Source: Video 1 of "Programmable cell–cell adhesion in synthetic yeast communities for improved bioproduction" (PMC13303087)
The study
The authors build budding yeast (Saccharomyces cerevisiae) strains lacking seven native flocculation and agglutination genes (007Δ), add back chosen adhesion proteins, and combine them with cross-feeding, in which each of two strains needs a metabolite the other supplies.

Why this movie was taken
It shows the lysine–adenine pair without an added adhesion gene, for comparison with a companion movie of the same pair expressing the flocculation gene FLO1. Green cells (sfGFP) are 007Δ lys2Δ, which need lysine; red cells (mRuby2) are 007Δ ade8Δ, which need adenine. The colours mark strain identity. According to the methods, equal volumes at equal density were mixed for 1 h in minimal medium, placed in a dish under a coverslip and imaged by confocal microscopy (20× objective) at 30 °C. Single panel. The caption gives 48 h; the methods give one image every 30 min over 36 h. No clock or scale bar is visible in the frames supplied.

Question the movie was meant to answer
How do the numbers and spatial arrangement of the two strains change over time when they are grown together without an added adhesion gene?

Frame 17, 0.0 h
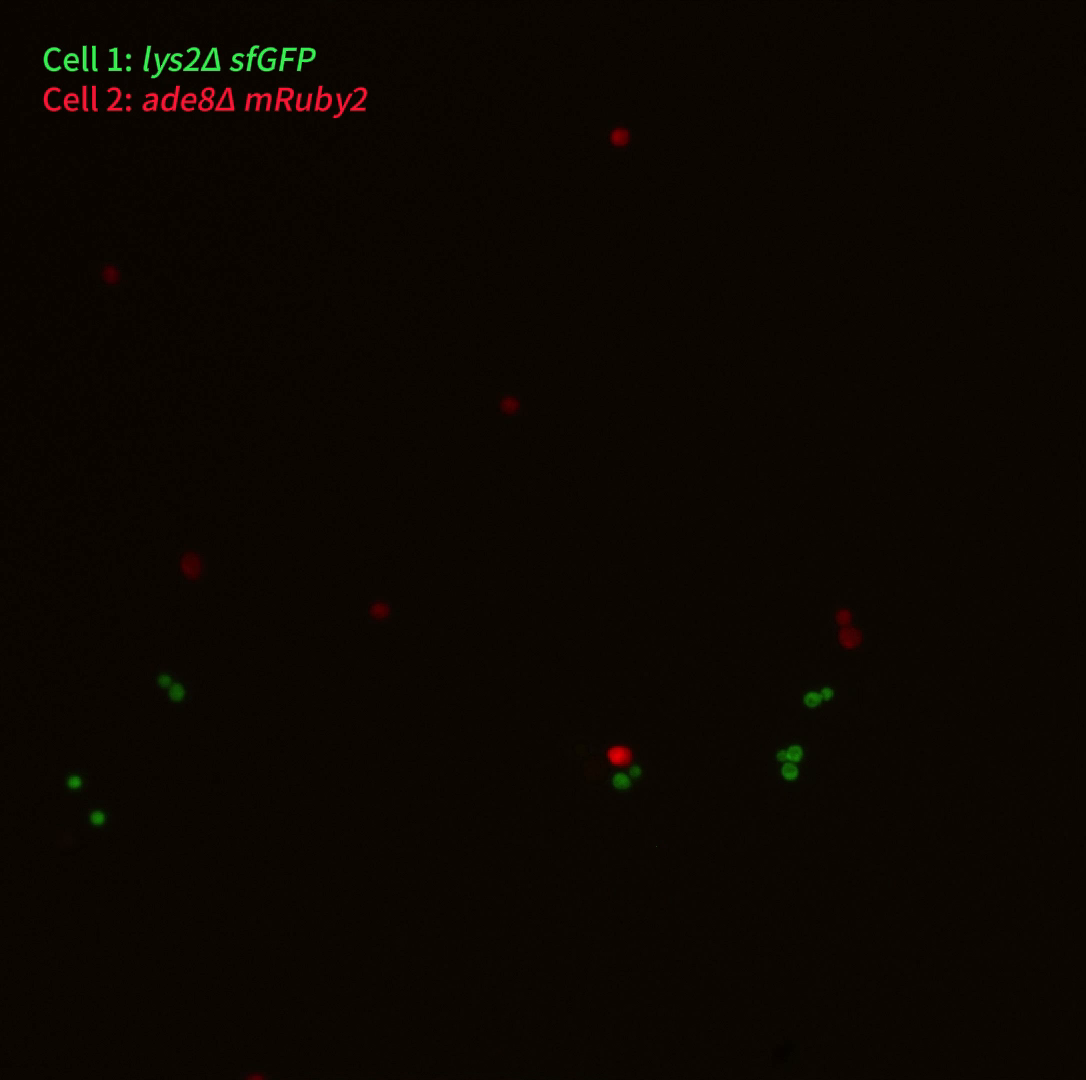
Two budding yeast strains share this dish, and neither can make everything it needs in minimal medium. The lys2Δ cells, marked by sfGFP, lack the α-aminoadipate reductase of lysine synthesis; the ade8Δ cells, marked by mRuby2, lack an early purine-synthesis enzyme and need adenine. Each must live on stored reserves and on what its partner releases. Yeast do not swim, so exchange depends on diffusion, and a metabolite released by a distant cell arrives diluted. Both strains also lack seven native flocculation and agglutination genes, and no adhesin has been added back, so nothing engineered holds partners together. The movie tests whether cross-feeding alone supports growth, and what arrangement results.

The community is sparse and starts near parity, with about eleven sfGFP and nine mRuby2 cells or buds in view. Most are singles or small groups of one strain; the pairs of unequal size are probably mothers with buds, carried over from earlier growth. Only one mRuby2 cell lies against an sfGFP pair, probably by chance settling. That cell is far brighter than its siblings, which could reflect expression level, focal position or poor health. Dark interiors in some sfGFP cells are probably vacuoles excluding the cytosolic reporter. One frame cannot show whether any cell is growing.

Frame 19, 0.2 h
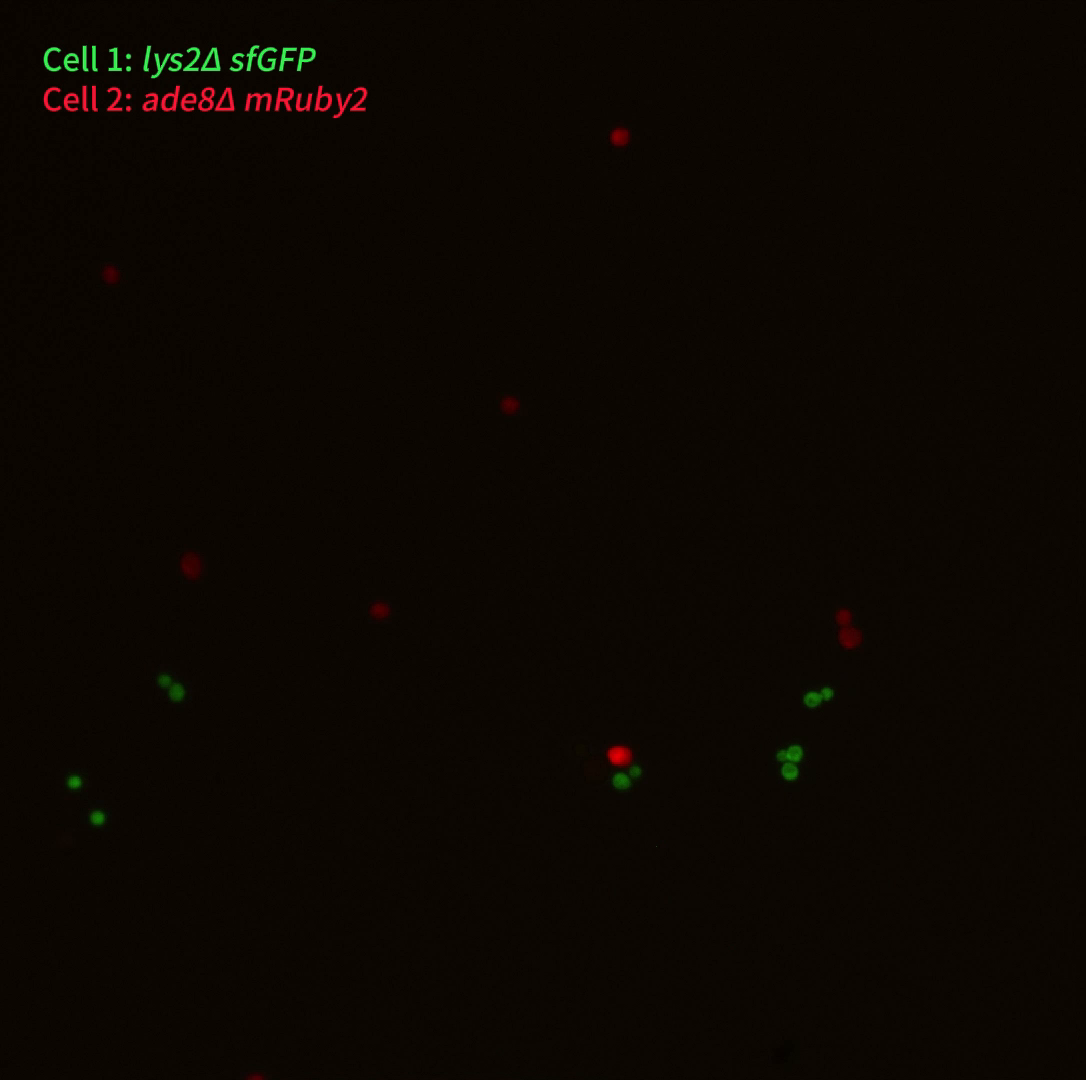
Nothing can be learned about the cells here: every sfGFP and mRuby2 cell keeps its exact place, size and neighbours because the same acquired image is still on show. Even the dark, probably vacuolar, regions inside the lys2Δ cells are identical, and the labelled ten minutes is shorter than the stated 30-minute sampling. The stillness therefore says nothing about whether the cells have settled, whether the one mixed-strain contact is stable or whether cross-feeding has begun. A real ten minutes would also be too short: budding yeast in good medium need roughly 90 minutes or more per division, and auxotrophs waiting for a partner's lysine or adenine are usually slower, so a starved cell and a growing one would look alike.

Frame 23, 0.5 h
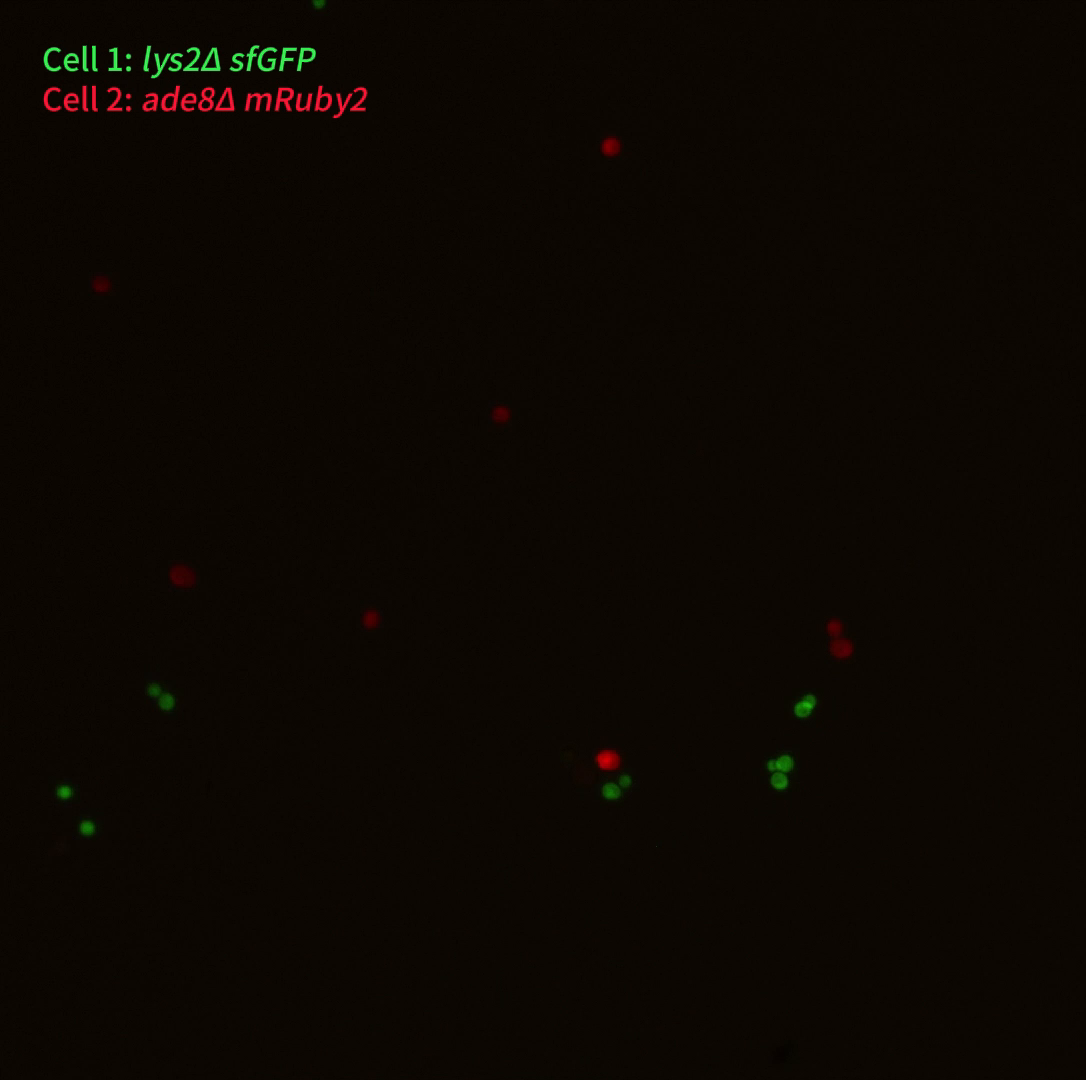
Neither strain has visibly grown or budded in this first half hour, so the cells are probably still living on stored lysine or adenine, or in a lag before division, though this interval is too short to tell which. The whole population shifts together by about one cell width, which is drift of the sample or stage. That drift also explains the lys2Δ cell appearing at one edge and the ade8Δ cell lost at the opposite edge; neither is a birth or a death.

Against this common shift, a few cells move on their own. The bright ade8Δ cell separates slightly from its lys2Δ neighbours, so that contact was probably chance settling without firm attachment, as expected with no adhesin. One small lys2Δ cell now partly overlaps its larger partner, and an oval ade8Δ cell has turned. Both look like passive pivoting or tilting of loosely settled cells.

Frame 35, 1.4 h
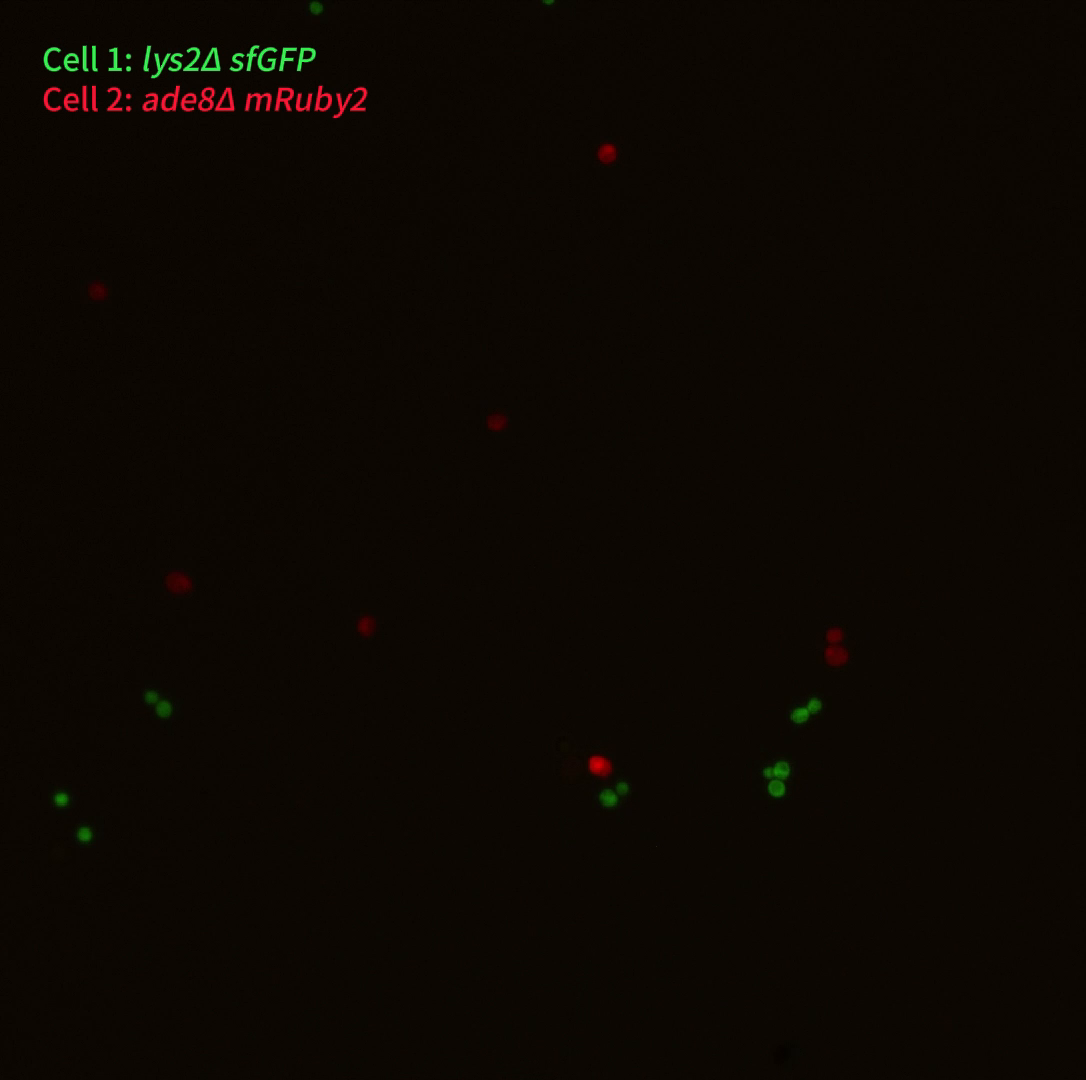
Neither strain has clearly added a bud or a cell after almost an hour more, so the community still appears to be in lag. Well-fed budding yeast could have nearly completed a division since the start, so this is stronger, though not conclusive, evidence that lysine and adenine exchange is not yet supporting fast growth. The likely reason is that scattered partners release little and diffusion dilutes it.

The visible changes are mostly passive. The small lys2Δ cell that overlapped its larger partner has swung back out beside it, supporting the earlier reading of tilting; the two may be a mother and daughter still hinged at their old division site. The ade8Δ pair has pivoted too, while the bright ade8Δ cell has edged further from its lys2Δ neighbours, again arguing against firm adhesion between strains. The slightly more oval outlines of one lys2Δ and one ade8Δ cell could reflect tilt or an early bud. The extra lys2Δ cell at the edge drifted in with the whole population.

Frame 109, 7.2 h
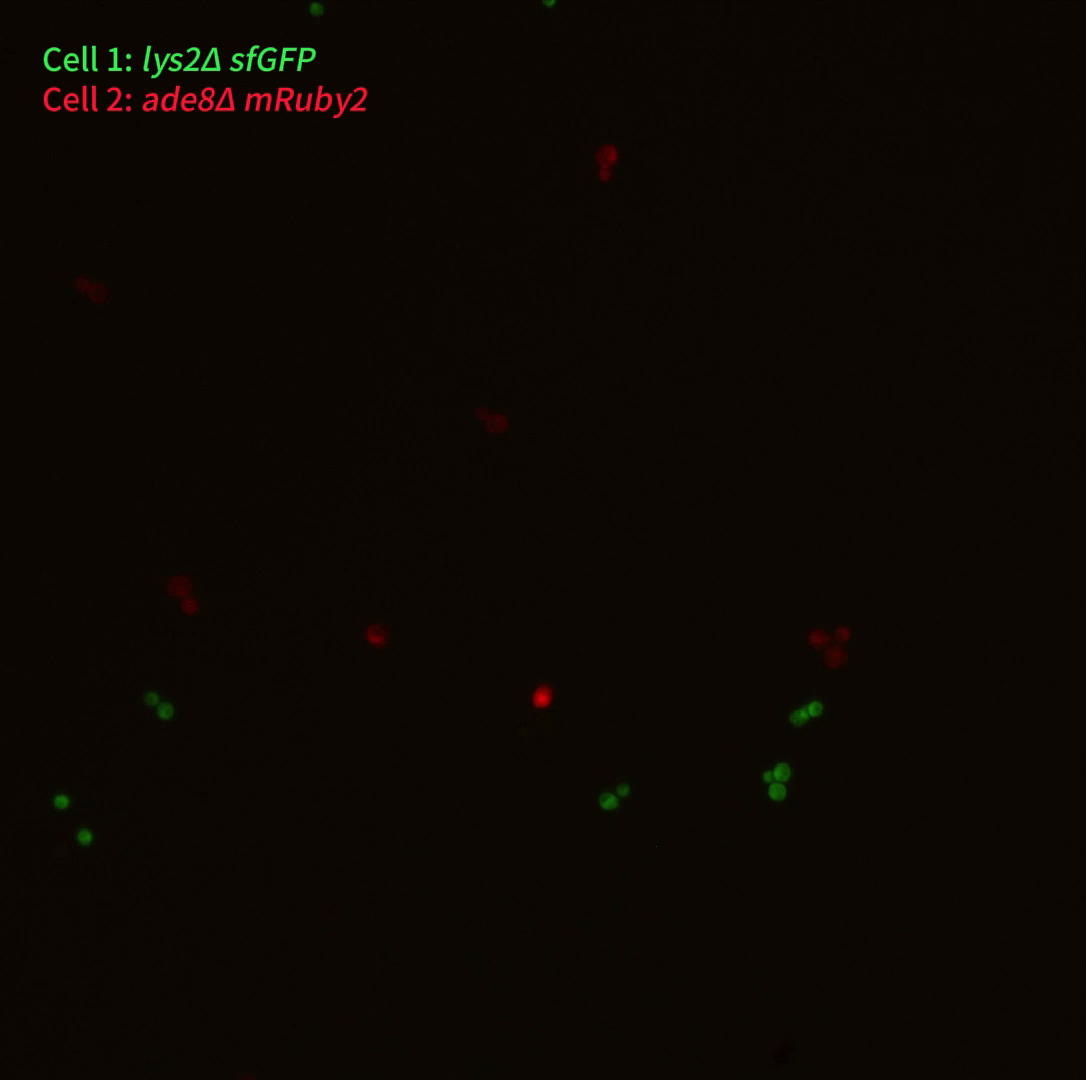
The ade8Δ strain has left lag first: all six ordinary mRuby2 sites bud in this interval, while the lys2Δ strain releases no new daughter. The oval ade8Δ cell buds first, by about 2.5 h, supporting the earlier suggestion of an early bud. A single far from any visible lys2Δ cell follows near 3.9 h, the pair becomes three near 4.5 h, and the other three singles bud around 6.0-6.3 h. Budding does not follow nearness to lys2Δ cells, so it needs no contact. It probably draws on stored purines, purines diffusing from lys2Δ cells, or both. The budding cells' fainter mRuby2 fits dilution by growth, though bleaching could contribute.

The lys2Δ cells enlarge a little but mostly do not bud, probably because lysine is short: two isolated singles widen by about a tenth. In one pair the smaller cell widens by about a quarter, and a small body between the two is probably a bud.

The bright ade8Δ cell wanders several cell widths from its former lys2Δ neighbours without budding, so it was never firmly attached to them. It carries along dim, almost non-fluorescent bodies that lay beside it from the start. They are probably dead cells, which makes poor health of the bright cell more likely.

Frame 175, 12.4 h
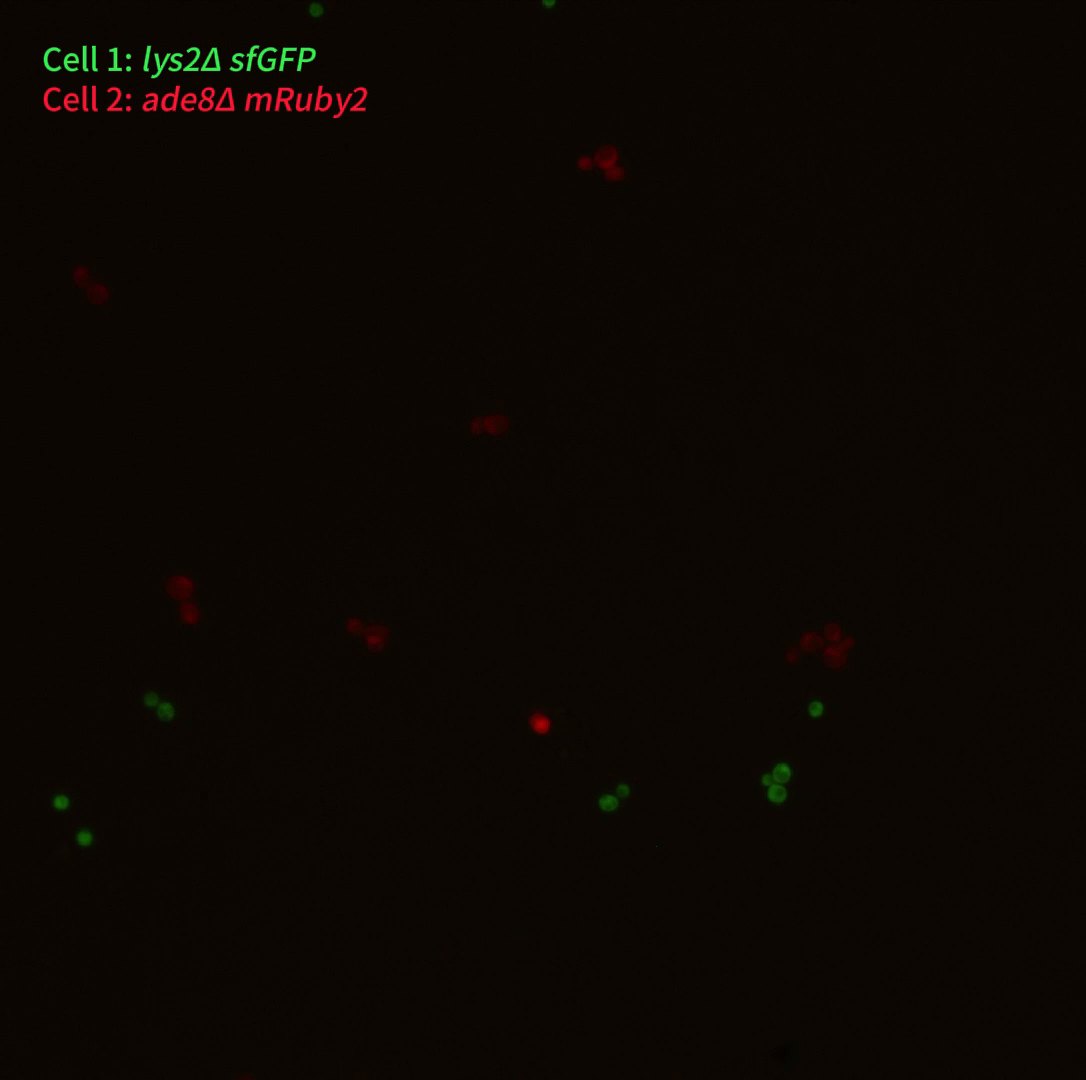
The ade8Δ strain keeps growing, but slowly and unevenly. The uppermost mother starts a second daughter near 9.6 h, which is separate by the end. The trio becomes a group of about five, with a further small bud beside its large mother near 12 h, while other daughters enlarge or barely change. Roughly one budding round or less in five hours suggests that purine supply is limiting. Daughters stay beside their mothers, so these single-strain clusters reflect local birth.

The lys2Δ strain loses ground. In the pair with the probable bud, one cell and that bud lose most of their sfGFP between 10.0 and 10.5 h and are almost dark by 11 h, while their neighbour stays put. A dim trace remains in place, so the cell's membrane probably failed and the sfGFP leaked out. In other lysine-starved lys2Δ yeast, cells also lose fluorescence abruptly as they rupture [PMC7470746]. A lysed cell could release purines to the nearby ade8Δ cluster, but that cluster was already budding. The other lys2Δ cells show no clear new buds, consistent with lysine starvation.

The bright ade8Δ cell drifts a little farther, then rests from about 9.6 h, still unbudded.

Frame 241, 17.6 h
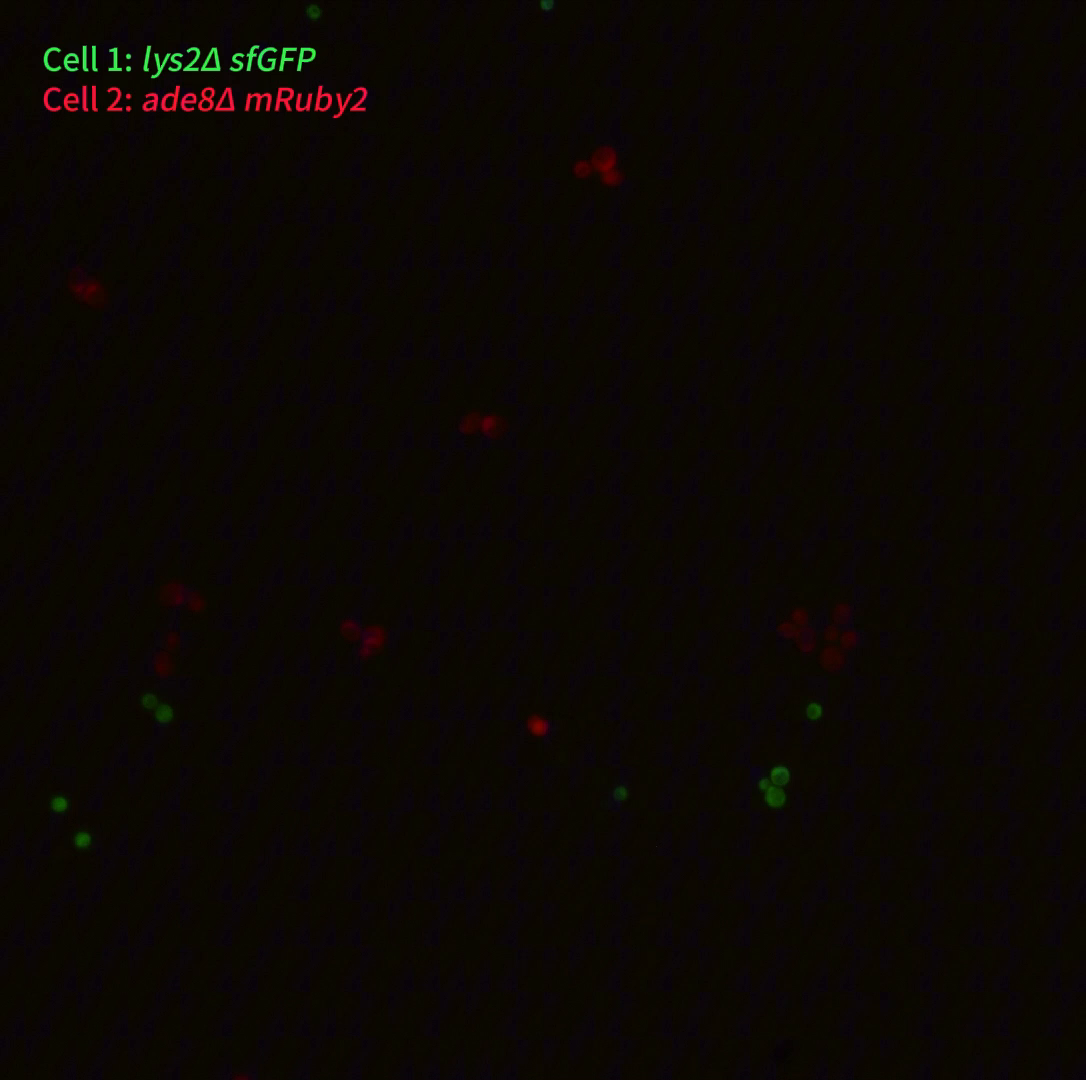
The ade8Δ strain makes another slow round of buds, while the lys2Δ strain still shows no clear division and loses another fluorescent cell. The large ade8Δ cluster opens into two groups by 12.9 h and reaches about eight cells. Farther from it, an ade8Δ mother and daughter each appear to bud, making four cells by 15.8 h, and another mother starts a bud near 16.6 h. Continued but uneven growth fits purine limitation, though stored purines and adenine released by lys2Δ cells remain indistinguishable as sources.

The group of four then splits into two pairs, and one ends up close to a lys2Δ pair. Without an adhesin, separated progeny can now drift apart instead of staying where they were born. The lys2Δ pair has not budded, so the new proximity has no visible benefit yet.

Elsewhere, the larger cell of a lys2Δ pair loses nearly all its sfGFP between 12.9 and 13.3 h while its partner stays put. Its dim round body remains at the site for hours, which fits membrane failure and leakage and argues against detachment. Such a cell would also release purines, but no growth response can be tied to it.

